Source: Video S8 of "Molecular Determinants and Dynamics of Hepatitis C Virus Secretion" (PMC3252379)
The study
The authors combine RNA interference against host membrane-trafficking genes with live imaging of the hepatitis C virus (HCV) core (capsid) protein in human hepatoma Huh-7.5 cells, to study how the virus leaves the cell.

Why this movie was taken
It is one of a set in which core is imaged together with different host markers. Cells were electroporated with RNA of an HCV carrying a tetracysteine tag in core (TC-core), transfected 48 h later with GFP-Rab11A, and stained at 72 h with ReAsH, a dye that binds the tag. Red is TC-core; green is GFP-Rab11A, a small GTP-binding protein of the recycling endosome. The movie is a single two-colour panel, a small cropped region of a cell, taken on a spinning disk confocal microscope at 37°C. Red and green exposures (200 ms each) were taken in sequence every 2 s. There is no printed clock or scale bar; ReAsH bleaches quickly.

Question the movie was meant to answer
How do TC-core puncta and GFP-Rab11A behave over time in this region, and what is their spatial relation to each other?

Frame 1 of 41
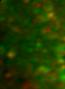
This is a small patch of cytoplasm in an infected hepatoma cell, three days after viral RNA delivery, where newly made HCV capsid protein meets the cell's recycling machinery. Core is made at the ER and loads onto lipid droplets; from other work, capsids are then enveloped at nearby ER membrane and virions leave through the secretory pathway. Rab11A, when GTP-bound, sits on recycling endosomes and recruits motor adaptors and tethers that send carriers along microtubules and actin toward the plasma membrane. The experiment asks whether core travels on these carriers.

At this moment the two populations overlap only partly. At least two compact puncta, one of them well isolated, carry both TC-core and GFP-Rab11A, while other spots are mainly core and others mainly Rab11A. Rab11A is also spread diffusely and is densest along one side of the region, probably clustered endosomes, with some mixed-signal spots among them. The core-only spots could be core at assembly sites or in compartments lacking Rab11A; ReAsH labels core, so it cannot say which puncta are enveloped virions. Overlap in one frame could also be two structures closer than the resolution limit, so shared movement over time will be the stronger test.

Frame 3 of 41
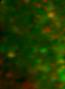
The puncta carrying both core and Rab11A hold their places over these 4 seconds: the isolated one and the one at the far end of the region each keep both signals and barely move. Because they stay still, the short delay between the two exposures cannot account for the overlap. This favours core on, or held against, a Rab11A membrane, probably one that is tethered or pausing between motor-driven runs. Two separate structures parked side by side would look the same, so the shared-movement test is still open.

Rab11A without obvious core is more changeable. A small Rab11A spot mid-region is replaced by a brighter one a short distance away, perhaps one carrier moving, though a faint spot already lay near there at the start. A broader mixed patch closer to the endosome-rich side dims and spreads, which could be endosomes dispersing or leaving the thin focal plane. The brightest core-rich spot stays put with little Rab11A, so the core population remains mixed.

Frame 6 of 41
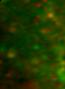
The two strongest double-positive puncta, the isolated one and the one at the far end of the region, stay anchored for another 6 seconds. Both keep TC-core and GFP-Rab11A, which supports a stable association, probably on tethered or paused membranes. In the far-end punctum, core now looks slightly offset from Rab11A, so the two could occupy adjacent domains or neighbouring structures; a small displacement between exposures could look the same.

The mixed patch near the endosome-rich side is more active. It re-brightens, then compacts into a smaller core-Rab11A punctum about one and a half spot widths farther from the cluster. This could be a core-bearing carrier leaving endosomes, or a separate spot coming into focus nearby.

Two small mid-region Rab11A spots brighten and fade alternately and are both visible at 4 seconds into this interval, which weakens the earlier idea of one moving carrier; several vesicles entering and leaving the focal plane fit better. Core-rich spots also change: one away from the endosome cluster, dim at the start, brightens again, and the brightest stretches sideways.

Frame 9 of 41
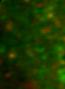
A core-Rab11A pair now begins the first clear run of the movie. The mixed punctum that formed near the endosome-rich side travels nearly two spot widths over these 6 seconds, away from the cluster and past the mid-region Rab11A spots. Rab11A lies ahead of core in the first step, which the delay between exposures could partly explain; the two then coincide for 4 seconds. The steady direction suggests motor-driven transport of a Rab11A carrier with core, although the path is still short.

The two anchored puncta stay in place. The isolated one shifts by about a fifth of a spot width, in both signals at once and without a matching shift at the far end, so drift of the whole field is unlikely and core and Rab11A there move as one unit. In the far-end punctum, core weakens more than Rab11A, with bleaching contributing, and its earlier offset largely closes, which weakens the adjacent-domains reading.

The core-rich spot away from the endosome cluster wobbles, lengthens and ends about one spot width from its start, now with slightly more Rab11A signal. This could be core joining a Rab11A membrane or one passing alongside. The Rab11A-rich cluster and the elongated core-rich spot persist.

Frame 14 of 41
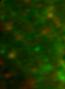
The core-Rab11A pair keeps running. The faint mixed punctum, now between the mid-region Rab11A spots and the isolated anchored punctum, travels about three spot widths over 10 seconds, away from the endosome-rich cluster, on a nearly straight path. With the previous interval, the run covers about five spot widths in 16 seconds. The punctum stretches along its track midway, then slows. Core and Rab11A stay within a small fraction of a spot width of each other for most of the way, though Rab11A looks weaker by the end, so core probably rides on a Rab11A-bearing carrier. The persistent direction fits motor-driven transport, probably along a microtubule, better than diffusion or the back-and-forth wobble seen earlier; in other work, core puncta travel along microtubules (PMC3197604). The movie cannot show whether the cargo is an enveloped virion, or whether this route leads to the plasma membrane.

The two anchored puncta stay double-positive and in place, so moving and tethered or paused core-Rab11A structures coexist. Of the two mid-region Rab11A spots, one remains and sharpens without obvious core, so Rab11A membranes do not all carry detectable core. Another Rab11A patch gathers beside the cluster, while the cluster's nearer end disperses or leaves focus.

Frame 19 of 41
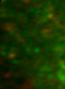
The core-Rab11A carrier has stopped near where its run ended. It stretches, drifts slightly back and dims, with ReAsH bleaching probably contributing. It now lies on a thin mixed streak that links the core-rich spot ahead of it with the path it came along. This could be a tubule drawn out on the track, or several unresolved structures in line.

The free Rab11A membranes are remodelling quickly. The Rab11A patch beside the endosome-rich cluster first condenses into a compact spot. Over the next few seconds it separates into a broader remnant and a smaller spot, which shifts about one spot width away while both dim. This could be a carrier leaving an endosome, but overlapping vesicles separating and slipping out of focus would look similar. Neither piece carries obvious core.

Both anchored puncta remain in place, but not unchanged. The far-end one loses roughly a third of both its core and its Rab11A signal for about 8 seconds, then largely recovers, as a membrane shifting through focus or changing shape would do; bleaching would not reverse. Core-to-Rab11A balance in the isolated one flickers, so single-frame composition shifts are weak evidence. The mid-region Rab11A spot also persists, so immobility is not specific to membranes with core.

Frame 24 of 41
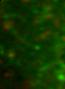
The far-end core-Rab11A punctum now loses its stability more fully than in its earlier dip. It stays compact for about 6 seconds, joined to a core-rich strand that has adjoined it since the start, then weakens until only a faint, core-rich remnant lies near its old site, separated from a core-rich patch on the strand. As its Rab11A fades, Rab11A brightens on a membrane along its opposite side, so Rab11A may be redistributing within a branched compartment. Material may also have left along a tubule, or neighbouring structures may be passing through focus; bleaching alone would not dim Rab11A too. The isolated punctum keeps both signals and its place, so tethering or pausing can outlast this interval.

The paused carrier is drawn out along the diagonal streak, clearest in the first 2 seconds; the streak then thins but remains, and no displaced punctum shows a second run. The mid-region core-rich structure lengthens and reorients, with mixed signal along it, suggesting a flexible membrane or several unresolved spots.

The small Rab11A spot shed beside the cluster reappears about one spot width farther out, with core in only one frame, and then leaves the region, which supports a departing carrier. The cluster concentrates into one bright, core-poor spot, probably endosomes gathering or coming into focus.

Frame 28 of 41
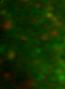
The far-end core-Rab11A structure reassembles or returns to focus: over the last 4 of these 8 seconds a compact double-positive punctum brightens close to its old site, with a mixed strand leading to the neighbouring patch. This weakens the earlier suggestion that its material had left. Recovery of both signals fits a shared, flexible membrane compartment shifting through the focal plane, although a second carrier could have arrived.

The elongated mid-region structure resolves into a core-rich spot and a mixed spot, with the core-rich one moving about a spot width away. Either a membrane divided or two neighbouring structures separated. The carrier that drew into a streak has not been lost, as a mixed punctum gathers again along the streak's line, consistent with a tubule retracting.

The isolated punctum stays anchored and double-positive. The bright, core-poor Rab11A spot dims while a patch beside it spreads, so the endosome concentration was transient, whether through dispersal or defocus.

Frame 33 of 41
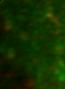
The core-Rab11A structures mostly stay confined while their membranes change shape. The far-end punctum remains compact and double-positive for all 10 seconds, which supports its return to a stable site. Beside it, the strand's core signal gathers into a core-rich spot for about 4 seconds, then spreads back along the strand. Core may be redistributing within a flexible compartment, or unresolved puncta may be shifting past one another. The former carrier stretches and rounds up again without a second run, as expected of a membrane held near its track.

The two products of the mid-region separation do not move apart further: the core-rich one stays while the mixed one fades, so division remains unproven.

The long-lived, core-poor Rab11A spot stays at its site for 8 seconds, then leaves it in one 2-second step. A weaker Rab11A spot lies about one spot width away at the end, so it may have hopped rather than vanished, though departure from focus remains possible. The endosome cluster's bright core-poor spot regains only part of its brightness midway and then dims again, so the endosomes keep shifting or moving through focus. The isolated punctum stays put, though fainter at the end.

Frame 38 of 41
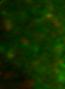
The core-Rab11A structures remain confined to short movements. One mixed punctum near the middle of the region, probably the former carrier, holds its place at first, then drifts a little under one spot width over the last 6 seconds. At the end its core signal dominates, with Rab11A offset to one side. It could be rotating or reshaping, or core and Rab11A could sit on neighbouring membranes, but a single-frame change cannot show separation, and this shift is too short to count as a second run.

Beside it, a core-poor Rab11A spot condenses for about 4 seconds, then gives way to two weaker spots, of which mainly the farther one remains. An endosome may have split, though vesicles crossing the focal plane would look similar.

The isolated punctum sharpens again in place, so its earlier fading was not loss of the structure. The far-end punctum also stays, while core in its strand gathers briefly once more. The endosome cluster persists with little core.

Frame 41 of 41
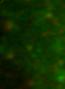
The mixed core-Rab11A punctum near the middle of the region makes one more short move. It shifts roughly one spot width in the first 2 seconds, toward the endosome-rich side, then almost stops and compacts with both signals together. The step brings it back beside the path of the earlier run, so the same track may serve both directions. This weakens the earlier idea that core and Rab11A were separating: Rab11A had been offset in the direction the punctum then moved, as the delay between exposures could produce. A brief motor-driven step is likely, although one fast step cannot exclude a tethered membrane relaxing or a similar spot replacing it.

The isolated punctum stays double-positive in place. The far-end punctum also stays, though core has weakened relative to Rab11A, with bleaching a possible cause. The endosome cluster keeps its bright, core-poor spot while a neighbouring lobe disperses or leaves focus.

Overall, some core stays with Rab11A membranes that mostly pause and occasionally move, which supports a role for recycling endosomes in core traffic without showing virion release.

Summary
HCV core, made at the ER, is packaged into virions that leave through the secretory pathway. Rab11A recruits motors and tethers to recycling endosomes, and silencing it leaves core at the Golgi (PMC10747773). These statements come from other work. In this infected cell, core and Rab11A shared some structures over about 80 seconds. The isolated double-positive punctum stayed in place, varying in brightness, and its small shifts occurred in both signals together. The far-end punctum dimmed partly at about 28–34 seconds, nearly vanished by 46, and recovered near the same site by 54, more likely through focus or membrane shape change than through departure and replacement. One faint double-positive punctum, probably formed from a mixed patch near the endosome cluster, ran about five spot widths between 10 and 26 seconds, probably motor-driven, then paused on a thin mixed streak. A mixed punctum, probably the same one, moved again late, mainly with one step back toward the cluster at 74–76 seconds. Core-poor Rab11A membranes appeared, split and faded within seconds, while their main cluster persisted. Some core-rich spots showed little Rab11A. Overall, core-bearing Rab11A membranes mostly paused and rarely moved.

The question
The movie answers partly. A subset of TC-core puncta overlaps GFP-Rab11A, and the overlap lasts: the isolated punctum is double-positive in frames 1, 9, 19, 33 and 41, although faint in core at the end. Most of these puncta stay confined. The best evidence for shared movement is the run in frames 6–14, where the two signals follow the same path, with a weaker step in frames 38–39. Overlap is incomplete, since core-rich spots (frames 1 and 9) and core-poor Rab11A spots (frames 19 and 41) also occur. Blur, focus drift, ReAsH bleaching and sequential exposures limit the reading. The movie does not show enveloped virions, release, or a requirement for Rab11A.

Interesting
1. The brightest Rab11A cluster stays core-poor, although the run seems to start beside it. Core may join only certain recycling membranes, or pass through the cluster too briefly to see. The pattern is fairly clear here, its cause unknown. Core could be compared with endocytosed transferrin and Rab11 effectors, counting overlap across many cells.

2. The mobile punctum ran away from the cluster, paused, and later a mixed punctum stepped back beside the same path. This could be one carrier switching between opposing motors on one track. A mixed spot stays near the pause site in almost every frame between, so shared identity is likely, but motor switching is a guess. Core puncta move along microtubules and are sensitive to nocodazole in other work (PMC3197604). Faster simultaneous two-colour tracking with labelled microtubules, with dynein or kinesin inhibition, would test it.

3. The far-end punctum adjoins a core-rich strand throughout, with Rab11A-rich membrane on its other side. Core gathered and spread along the strand, and the punctum recovered near its old site. This suggests a tethered, branched tubular compartment, with moderate confidence in the stable site but low confidence in a continuous tubule. Fast volumetric super-resolution imaging or correlative electron microscopy could test continuity and whether core there is enveloped; depleting tethering factors would test anchoring.

